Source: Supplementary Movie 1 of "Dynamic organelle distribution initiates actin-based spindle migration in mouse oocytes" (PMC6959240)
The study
The authors film mouse oocytes maturing in culture during meiosis I and test what formin-2 (FMN2), a protein that nucleates actin filaments, does in positioning the spindle. Oocytes are collected with an intact nucleus (germinal vesicle), held arrested while any injected mRNA is expressed, then released to mature.

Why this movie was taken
It belongs to a set of three comparing wild-type oocytes with oocytes expressing one of two FMN2 fragments, called CLD and SLD. From the order it is most likely the wild-type control, but the caption does not say so. One oocyte is shown in a single panel: transmitted light in grey, chromosomes in magenta (the chromosome label is not named for this movie). The spindle itself is not labelled. The printed clock, read as hours:minutes, runs from 00:00 to 03:00 over 37 frames, about 5 min apart. No scale bar is seen in the frames supplied.

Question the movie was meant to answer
Where are the chromosomes within the oocyte over time, and does their position change; if so, when, in which direction and how far?

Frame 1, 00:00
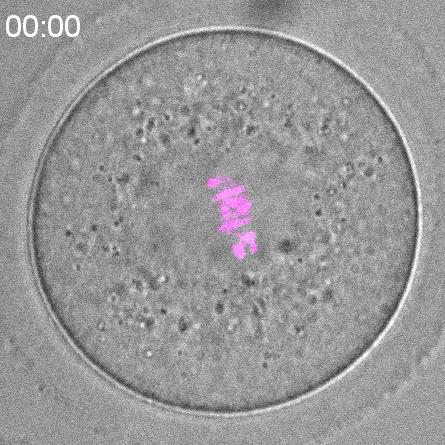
A mouse oocyte in meiosis I must divide very unequally, keeping nearly all its cytoplasm while discarding half of its homologous chromosomes into a small polar body. The spindle, a microtubule machine built without centrioles, usually assembles near the centre of the cell, so it has to reach the cortex before anaphase. Earlier work showed that this migration needs actin filaments nucleated by FMN2, with myosin activity and cytoplasmic flow also proposed to contribute. This movie probably supplies the wild-type course against which the FMN2 fragments are compared; only chromosomes are labelled, so they stand in for the spindle.

The oocyte has already lost its germinal vesicle, and its condensed chromosomes form a broad plate, probably late prometaphase or metaphase I. Several bodies lie elongated across the plate, as expected of bivalents pulled toward opposite poles, though one group sits slightly apart at one end. The plate's middle lies within a few percent of a cell diameter from the centre. Around it, a granule-poor zone stretches farther to either side of the plate than along it, probably the space from which the unlabelled spindle excludes organelles. The inferred spindle axis therefore runs across the plate. The cortex is smoothly round, with no polar body in view, so migration has barely begun, if at all.

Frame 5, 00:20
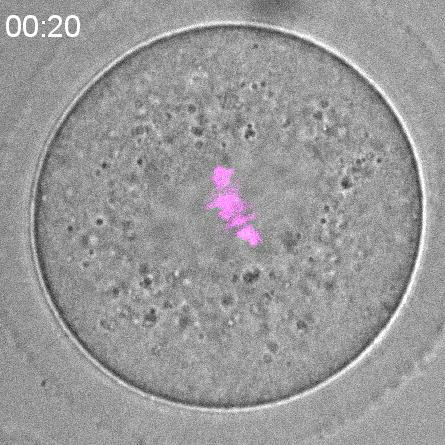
The bivalents keep adjusting within a plate that stays near the cell centre, with no clear migration yet. At one end of the plate, two chromosome bodies that were splayed apart at the start close into a single compact mass by 00:10 and remain so to 00:20, while the plate's length hardly changes. Kinetochore microtubules and chromosome-arm motors are probably still balancing the bivalents, several of which remain stretched across the plate. A bivalent turning relative to the focal plane could produce a similar change. The plate also tilts by roughly 10° by 00:10 and stays close to that angle, as far as its uneven ends allow this to be judged.

Most of the chromosomes' displacement is shared with the whole oocyte. Relative to the cell outline, the plate ends only 1–2% of a diameter from where it began, after a short excursion at 00:10, and shows no steady direction. Spindles in other mouse oocytes migrate straight along their long axis to the closest cortex (PMC8077531), so this looks more like jitter than the start of transport. The granules shuffle locally without a common stream, so FMN2-dependent actin may be active here, but any net push is too weak or too balanced to show. No homologues have separated.

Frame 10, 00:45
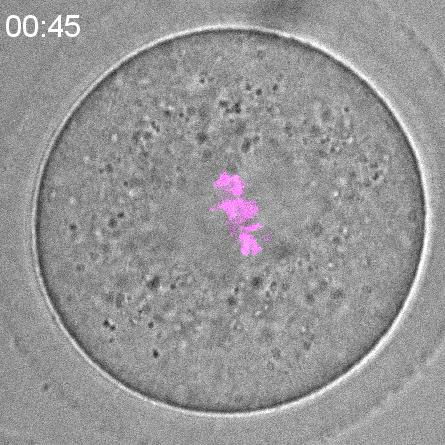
The spindle is holding its place near the middle of the oocyte while individual bivalents keep moving within the plate. Measured against the cell outline, the plate's centre ends about 1% of a cell diameter from where it was at 00:20, after a brief step and return around 00:35, no more than frame-to-frame jitter, so migration still has not started. The plate turns by about 10° by 00:30, undoing its earlier tilt, and then holds that angle. This may be a slight spindle rotation or different bivalents coming into focus.

At one end, bivalents stand apart at 00:25, merge at 00:30, separate again by 00:40 and lie closer at 00:45. This reversibility shows that kinetochore attachments are probably still being adjusted, though bivalents tilting through the focal plane could contribute. None splits lastingly into homologues, so anaphase has not begun.

Granules rearrange without a clear common stream, and the granule-poor zone persists on both sides of the plate. Any actin-driven forces on the spindle are therefore probably still near balance.

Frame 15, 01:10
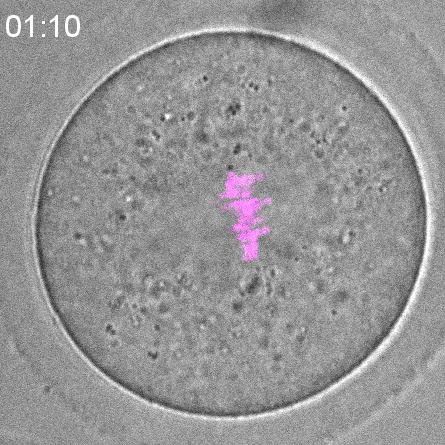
The spindle may be taking its first small step along its own axis. Relative to the cell outline, the plate moves by nearly 2% of a cell diameter between 00:45 and 01:00 along the inferred spindle axis, then holds there to 01:10, about 5% off centre. In every frame from 00:50 the plate lies farther along this axis than at any time in the preceding half hour. The step is only about twice the frame-to-frame jitter, but it has not been reversed. A slight excess of actin-based force on one side could do this, though granules elsewhere show no common stream.

The bivalents change arrangement at the same time. The plate goes from a few separate clumps at 00:45 to a more continuous row by 01:10, with several bivalents lying as roughly parallel bars across it. Kinetochore microtubules are probably pulling homologues toward opposite poles while chiasmata hold them together. The plate is no wider along the spindle axis for most of this time, however, so a general rise in tension is not shown. At one plate end, a bivalent looks forked at 01:05 but is compact again at 01:10, so this is not anaphase.

The plate turns by roughly 10°, nearly all of it between 01:05 and 01:10 as one end swings. That is no larger than earlier swings, so rotation of the whole spindle is not established.

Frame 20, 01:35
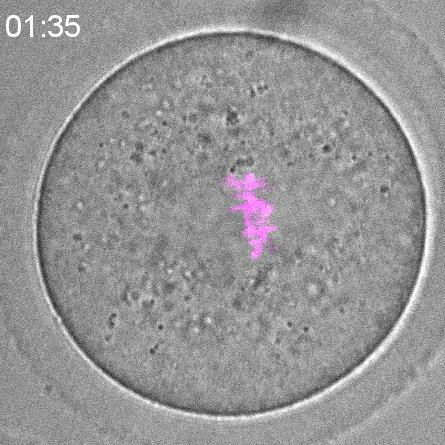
The spindle is still near the middle of the oocyte but is beginning to drift along its own axis. Relative to the cell outline, the plate stays at about 5% of a diameter off centre until 01:25, then shifts by 01:35 to about 6.5%, nearly 2% beyond where it was at 01:10. This is the same direction as the last small shift. The step is close to the earlier jitter, so only continued movement would show transport. Granules still show no clear common stream, so FMN2-dependent force may be only weakly unbalanced.

Bivalents keep making short excursions: a cluster at one plate end partly separates at 01:15 and rejoins, and one bar-shaped chromosome body projects toward the leading pole at 01:30 but is largely back by 01:35. The plate as a whole becomes slightly broader along the spindle axis, by about a tenth, without growing longer. Bivalents stretched between the poles, or several displaced unevenly from the equator, could explain this, as could tilting through focus. Homologues have not separated.

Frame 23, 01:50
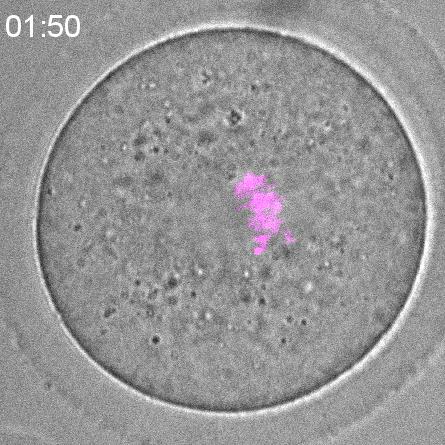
The spindle has probably begun to drift slowly along its own axis. Relative to the cell outline, the plate's middle moves another 2% or so of a cell diameter, to about 8% off centre. The advance is uneven, but this is the third interval with a net shift the same way, so jitter alone now looks less likely. Assuming an oocyte about 80 µm wide, that is roughly 0.1 µm per minute. Prominent granules away from the spindle do not share the displacement, which argues against a bulk shift of the cytoplasm. A small excess of actin-based pushing or pulling could produce this, though no actin is labelled.

The bivalents are still not neatly aligned: several bars merge into thicker clumps, and by 01:50 a small chromosome body lies apart from one plate end, toward the nearer cortex. It may be a bivalent pulled poleward or one tilting into focus. Most chromosomes remain in one plate, so this is not anaphase.

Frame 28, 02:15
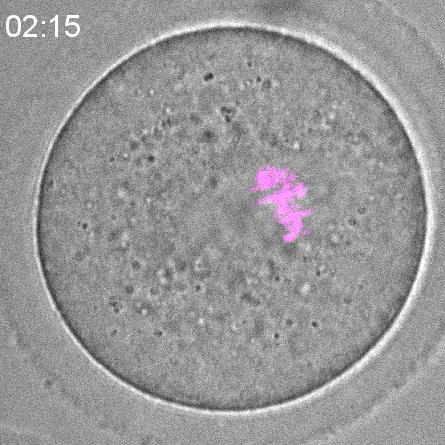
The spindle is now clearly migrating along its inferred long axis toward the nearer cortex, so the earlier drift was probably the start of sustained transport. Relative to the cell outline, the plate goes from about 8% to 14% of a diameter off centre. Most of that advance comes after 02:00, and about half of it between 02:00 and 02:05, with no return. Assuming an 80 µm oocyte, the average is about 0.2 µm per minute, roughly twice the previous pace. The force imbalance has probably grown, whether through FMN2-dependent actin pushing behind the spindle or pulling at its leading pole; unlabelled actin leaves both open.

Granules far from the plate do not follow it, so the spindle is moving through the cytoplasm rather than with it. The granule-poor zone is shifting with the plate: granules thin out between the plate and the cortex ahead and begin to enter the space behind. Just ahead of the plate, granules move slowly back toward it, probably passing around the advancing spindle. This supports the zone being the body of the spindle.

Meanwhile, the stray chromosome body rejoins the plate by 02:05, and another stands out on the leading side at 02:10 and still bulges from the plate at 02:15. Bivalents are thus probably still adjusting during transport, though focus changes could contribute, and homologues remain together.

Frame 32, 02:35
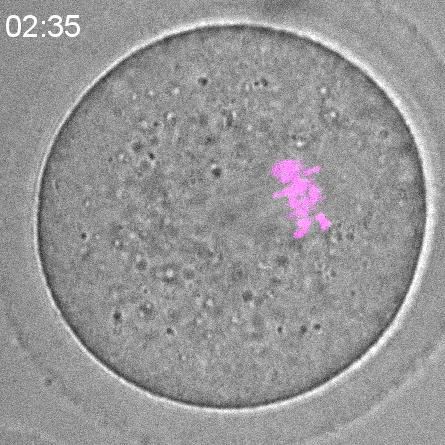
The spindle keeps migrating toward the same side of the cortex at close to its earlier pace. Relative to the cell outline, the plate's middle goes from about 14% to 19% of a diameter off centre, advancing in small steps without a lasting return. With the assumed 80 µm oocyte, that is again nearly 0.2 µm per minute, so the net force is probably being sustained rather than growing. The plate remains roughly a third of a diameter from the cortex ahead, so transport is unfinished.

Distant granules still do not share this displacement, but those close behind the spindle now creep after it at about a third of its speed. Granules keep filling the former clear zone there. They may be drawn into the space the spindle leaves, or carried by local actin or flow; neither is labelled.

Chromosome alignment remains imperfect during transport. On the leading side, near one plate end, a small body projects at 02:25, stands apart at 02:30 and is still displaced at 02:35, when a bar at the other end also projects toward the leading pole. These may be bivalents with unbalanced kinetochore pulling, or ones partly out of focus. No matching set of chromosomes moves to the opposite pole, so this is not anaphase.

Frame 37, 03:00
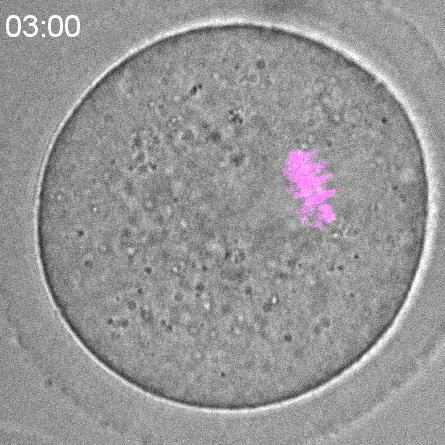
The spindle keeps moving toward the nearer cortex, but more slowly. Relative to the cell outline, the plate's middle goes from about 19% to 22% of a diameter off centre, mostly along its inferred long axis, or about 0.1 µm per minute for the assumed 80 µm oocyte. The net force may be weakening or meeting more resistance, though a pause in a stepwise movement would look the same over so short a time. Granules close behind the spindle go on following it while distant ones stay put, and the former central clear zone is now about as granular as the cytoplasm around it.

The displaced leading-side body touches the plate again by about 02:45 but still projects from its end. By 02:55 the bivalents lie as nearly parallel bars along the spindle axis, the most orderly arrangement so far, probably reflecting more balanced kinetochore pulling, although by 03:00 part of the row has merged again. The plate is now about a fifth broader along the spindle axis than in the first hour and slightly shorter, which stretched bivalents could explain. Homologues remain together, and the cortex shows no polar body bulge.

The movie thus ends mid-migration: the chromosomes crept only slightly for roughly 100 minutes, then moved steadily one way, with nearly 30% of a diameter left to the cortex.

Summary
A mouse oocyte moves its meiosis I spindle off centre so that it can later discard a small polar body. In other studies this movement needs actin filaments nucleated by FMN2. Here only the chromosomes report the spindle's position.

From 00:00 the nucleus is already gone and the bivalents form a plate near the centre. A granule-poor zone on both sides suggests that the spindle axis runs across the plate. Until 00:45 the plate turns back and forth by about 10° and jitters without net transport. It takes a small step along the spindle axis by 01:00, pauses until about 01:25, then drifts slowly. Migration is clear by 02:15, at roughly 0.2 µm per minute assuming an 80 µm oocyte, then slows after 02:35. The granule-poor zone moves with the plate, and granules fill the space behind. Bivalents repeatedly leave and rejoin the plate, which becomes about a fifth broader along the spindle axis, and lie most orderly around 02:55. A growing force imbalance on the spindle probably drives the movement, but the movie cannot separate pushing from behind and pulling from ahead. By 03:00 homologues have not separated and no polar body has formed.

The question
The chromosomes do change position. Relative to the oocyte outline, the plate's middle is about 3% of a diameter off centre at 00:00 and 00:45, 5% at 01:10, 6.5% at 01:35, 8% at 01:50, 14% at 02:15, 19% at 02:35 and 22% at 03:00. Slow drift began between roughly 00:45 and 01:30, and faster transport between about 01:45 and 02:05. The plate moved toward the nearer cortex, almost perpendicular to its own length and so along the inferred spindle axis. Nearly 30% of a diameter remained ahead.

The movie answers timing, direction and distance clearly within the image plane. It answers only partly overall: arrival is not shown, depth is unknown, and one oocyte, probably wild type, cannot establish FMN2's role. In the paper's next two movies, filmed over the same printed three hours, the plate stays within about 4% of centre in Movie 2 but goes from 3% to 20% in Movie 3, so this oocyte behaves like the latter.

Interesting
The spindle's final direction matches its small initial offset. Other work attributes the first imbalance of pole forces to a slightly off-centre spindle and an initial push, and describes straight migration along the long axis to the closest cortex (PMC8077531). This movie fits that, but confidence is low, because the offset is close to jitter and the oocyte in Movie 2 has a similar offset without migrating. Comparing initial offset with direction in many oocytes, or displacing spindles with a microneedle, would test it.

Migration proceeds while bivalents still make reversible excursions, some on the leading side. Transport may therefore not require completed alignment. I am fairly confident of the excursions but less so of their cause, since tilting through focus could mimic them. Three-dimensional imaging of kinetochores and microtubules would distinguish these.

Granules refill the former central clear zone while the cytoplasm ahead of the spindle clears, and granules close behind follow the spindle at roughly a third to a half of its speed. Distant granules do not follow, and granule content to the sides and at the opposite side of the cell changes little, so a focus shift alone is unlikely. Confidence is good for the refilling, moderate for the following motion and low for its mechanism, which could be passive refilling, local actin or flow. Tracking labelled vesicles and actin, with and without FMN2, would test it.

